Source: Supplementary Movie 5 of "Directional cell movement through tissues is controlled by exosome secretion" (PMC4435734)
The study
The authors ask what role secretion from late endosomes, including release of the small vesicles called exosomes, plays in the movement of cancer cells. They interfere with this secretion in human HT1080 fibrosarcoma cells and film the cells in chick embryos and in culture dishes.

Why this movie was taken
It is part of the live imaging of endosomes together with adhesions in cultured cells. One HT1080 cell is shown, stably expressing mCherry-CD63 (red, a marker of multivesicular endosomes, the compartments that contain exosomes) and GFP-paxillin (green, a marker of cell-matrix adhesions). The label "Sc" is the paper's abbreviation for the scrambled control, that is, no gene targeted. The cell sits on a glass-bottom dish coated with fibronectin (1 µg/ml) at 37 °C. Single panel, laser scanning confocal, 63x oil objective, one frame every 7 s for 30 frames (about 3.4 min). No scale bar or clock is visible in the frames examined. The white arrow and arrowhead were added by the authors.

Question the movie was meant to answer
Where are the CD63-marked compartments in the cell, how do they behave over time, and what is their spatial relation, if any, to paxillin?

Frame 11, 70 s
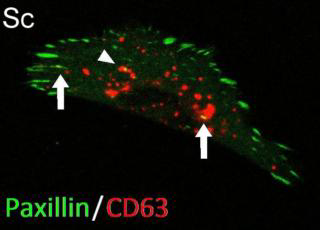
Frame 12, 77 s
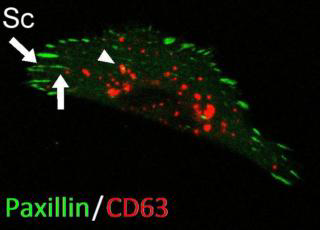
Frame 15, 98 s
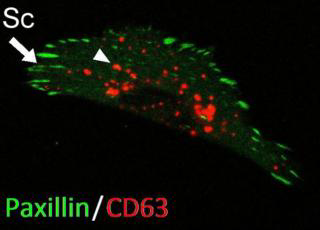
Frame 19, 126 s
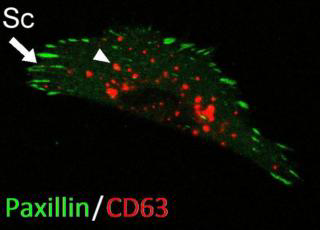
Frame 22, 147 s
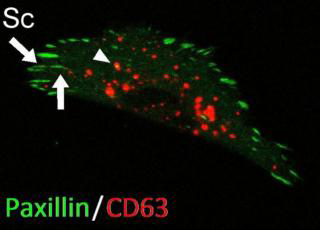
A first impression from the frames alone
Paxillin travels with a CD63 endosome, often as a patch on one side. Frames: the paxillin signal leaves its first site with the endosome at 49-56 s, returns with it by 70 s, and moves inward with it at 189-203 s, with no paxillin left at the vacated site. It often sits toward one side of the CD63 body and fades and returns. Knowledge: paxillin is usually described as a cytosolic scaffold at adhesions. Inference: a local membrane domain on the endosome may recruit paxillin, or adhesion material may have been taken inside it. Most equally bright endosomes show no such signal, so simple spill-over between channels is unlikely.

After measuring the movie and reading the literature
Adhesion protein rides on a moving endosome
In one crawling cancer cell, signal for the adhesion protein paxillin travels with one of 14 tracked endosomes, the one the authors themselves marked and described; only its brief dimming is not in the paper.

CD63 marks late endosomes that hold exosomes; paxillin normally scaffolds cell-matrix adhesions. The first reader saw paxillin riding on one CD63 endosome inside a migrating HT1080 cell. The decisive control, a cell with mCherry-CD63 and no GFP-paxillin, is not in the material, so autofluorescence of this one body cannot be ruled out.

What is seen holds for 1 of 14 tracked endosomes, in one cell. Green on its centre stands above background in 28 of 30 frames, against 0 to 14 in the others. My first co-movement test was biased because it searched for green near red. Tracking green alone removes that bias: the spot stays within 2.2 pixels of the endosome in all 30 frames and moves the same way in 4 of 4 jumps, with step correlations of 0.85 and 0.79. The abandoned site falls from 143 and 127 to 43 and 39, then refills when the endosome returns. A true fixed adhesion stays put. Between jumps the evidence is weaker: with jumps removed, the vertical correlation is only 0.28.

Spill-over is unlikely, since similarly bright endosomes have median central green excess of 6 against 67.

Two details of the finding are thin. The one-sided position averages one pixel, near the resolution limit; it does not follow velocity, but merged bodies and compression remain. The signal drops about 40% in frames 14-19 and recovers while adhesions are steady. Red falls less, yet green and red sums correlate at 0.73 across the movie, so focus or shape probably contributes.

Mechanism is untested. Paxillin could be inside the endosome, on its outer face, or in a fused autophagosome. I lean to adhesion material on its way to a late compartment, only by analogy: paxillin is sorted through Rab7 and LC3 compartments in breast cancer cells and has been seen surrounded by LC3. The paper's word 'within' goes beyond this resolution.

The finding is not new. The source text says some CD63-positive endosomes also carried paxillin and cites this arrowhead; the legends call it paxillin within endosomes. Fig. 6a shows the body but enlarges only peripheral adhesions. Fig. 7 and Supplementary Fig. 5 do not show it.

Other movies cannot test repetition: S6 and S8 use an acid-quenched CD63 reporter and S9 shows paxillin alone.

In short: real as a travelling green signal on one endosome, already reported, with only an inconclusive dip left over.

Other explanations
1. Spill-over of mCherry into green: about 3%. Against: 192 detections of similarly bright red bodies have median centre excess 6 against 67; target bright in 28 of 30 frames, others in 0-14. For: green and red sums correlate at 0.73.
2. Overlap with a fixed adhesion: about 3%. Against: 4 of 4 jumps shared, vacated site empties, true fixed bar stays put.
3. Autofluorescent body in one late endosome: about 15%. For: only 1 of 14. Against: dims and recovers. The needed control is missing.
4. Dip from focus, depth or shape: about 65%. For: elongated body in some dip frames, green-red correlation 0.73. Against: green falls far more than red; adhesions steady.
5. One-sidedness from channel offset, compression or two merged bodies: about 60%. Against a constant shift: its direction changes and does not follow velocity.

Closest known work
PMC4435734 (source, opened, passages): same endosome and same claim; differs only in having no track or time course.
PMC5458201 (opened, passages) is the nearest other paper: Rab7-dependent sorting of Y118-phosphorylated paxillin to autophagosomes, with live transient overlap of GFP-paxillin and mCherry-LC3 at adhesions. Differs: LC3 not CD63, at adhesions rather than on a travelling inner endosome.
PMC5703610 (opened, passages): paxillin-EGFP surrounded by LC3; no CD63.
PMC7190671 (opened, searched for paxillin: no match): later CD63 reporter paper.
PMC8281050 (title and abstract only, not opened): FAK on integrin-positive recycling endosomes.
Left as new: only the measured co-movement and the dip in 1 endosome.

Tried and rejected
Spill-over: disfavoured by bright red bodies without central green. Fixed adhesion: rejected by the vacated site and the fixed control. Search bias: my first correlation was biased; green-only tracking and 13 comparison tracks still support co-movement. Velocity lag as cause of the offset: not supported. Bleaching or whole-cell dimming as cause of the dip: not supported. Second travelling example: not found in 13 other tracks; (196,131) is a weak spot that is not seen to travel, (203,117) is a fixed bar, hits near (134,76) are weak. The comparison tracks moved little (five steps of 3 px or more in four of them, tracker swaps not excluded), so they test green brightness better than jump-following. Other movies: S6 shows diffuse perinuclear paxillin, S8 is TIRF, S9 is paxillin alone at the edge.

